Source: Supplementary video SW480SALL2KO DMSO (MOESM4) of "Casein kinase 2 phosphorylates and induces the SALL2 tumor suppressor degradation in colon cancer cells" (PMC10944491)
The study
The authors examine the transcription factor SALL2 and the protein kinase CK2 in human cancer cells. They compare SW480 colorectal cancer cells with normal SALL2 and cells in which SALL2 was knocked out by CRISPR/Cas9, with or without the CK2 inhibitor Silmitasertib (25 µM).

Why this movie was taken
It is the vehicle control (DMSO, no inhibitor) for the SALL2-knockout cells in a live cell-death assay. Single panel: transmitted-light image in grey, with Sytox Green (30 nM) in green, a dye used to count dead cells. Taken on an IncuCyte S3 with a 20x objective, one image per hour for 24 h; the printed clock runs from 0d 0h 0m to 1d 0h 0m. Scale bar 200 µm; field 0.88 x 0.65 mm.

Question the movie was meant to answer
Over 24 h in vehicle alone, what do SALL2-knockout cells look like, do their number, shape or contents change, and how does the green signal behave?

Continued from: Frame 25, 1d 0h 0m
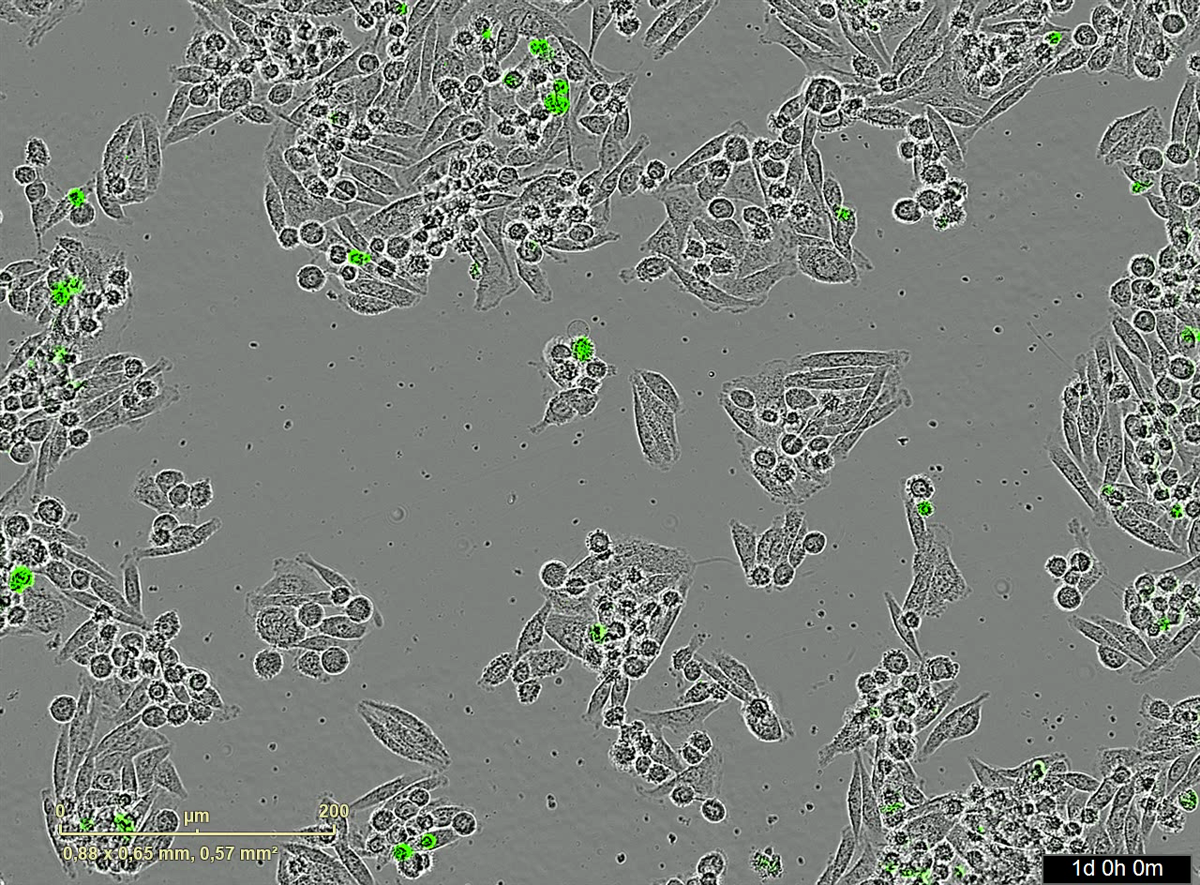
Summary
SALL2-knockout SW480 cells grow as adherent islands and loose round clusters. To divide, a flat cell loosens its adhesions, becomes a smooth sphere, gives two smaller cells, and these re-spread, probably through actin protrusion and new adhesions; the fastest clear case goes from flat to flat in about three hours (4–7 h). From 0 to 3 h islands flatten and spread. One-to-two sequences follow throughout, for example at 4–6 h, 12–14 h, 15–16 h and 21–22 h, out of step between most neighbours, and by 24 h the islands are more crowded. Some round cells neither divide nor die within view, consistent with the loose attachment known for this line.

Death runs alongside at a low level. Dying cells typically go from faint to strong Sytox within one to a few hours as the membrane fails and DNA is exposed. A pale balloon often appears with this rupture (5, 10, 13–14 and 20 h). One flat cell contracts at 15 h and blebs at 16 h while excluding dye; its probable remains label strongly only at 21 h. New deaths occur singly or in small local groups (17 h, 19–20 h), while most neighbours keep excluding dye. The field shifts by about 60 µm at 15 h, so cells entering at its edges are not growth.

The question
In vehicle, knockout cells remain a mix of flat, spindle-shaped and round cells. Their number rises, judged by followed divisions; in the area visible throughout, cell cover grows from roughly 37 to 53%. Their cytoplasm stays granular, without widespread large vacuoles, whereas the companion movie of these cells in Silmitasertib shows clear vacuoles by 4 h, so they would have been visible here. Sytox stays confined to a scattered minority. Strongly labelled places in the shared area rise from about 11 to 19, but against more and denser cells, so a rising death fraction is not shown.

The movie answers its descriptive question clearly for shape and contents, and partly for number and death rate. Alone, it cannot show what SALL2 loss or Silmitasertib changes.

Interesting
1. Two giant cells at upper right, about 28 µm across, round up from a spread state. The lower is a smooth sphere from 19 to 23 h and several bodies at 24 h; the upper rounds by 20 h and is still one sphere at 24 h, with internal clefts. This could be delayed, multipolar division of polyploid cells. Confidence is moderate to low, because fragmentation or vacuoles fit too. Labelled histone and tubulin, imaged every few minutes, would decide; wild-type cells would show whether SALL2 matters.

2. A labelled spot sits inside a corpse's balloon at 21–22 h, absent at 20 h and fading by 23 h. Nuclear fragments may enter the blister after apoptosis. Confidence is moderate for trapped DNA, low for apoptosis in that cell; the dye-excluding blebs at 16 h are better evidence that apoptosis occurs in this culture. A caspase-3/7 reporter, a caspase inhibitor and a membrane dye with z-stacks would test it.

3. Sytox signal can fade: in the left island one patch dims by 18 h and its bright neighbour is reduced to speckles by 22–24 h. DNA may degrade, leak away or be cleared by neighbours, so endpoint counts could miss earlier deaths. I am confident of the loss, not its cause. Tracking each corpse, with DNase inhibition or a phagocytosis reporter, would help.

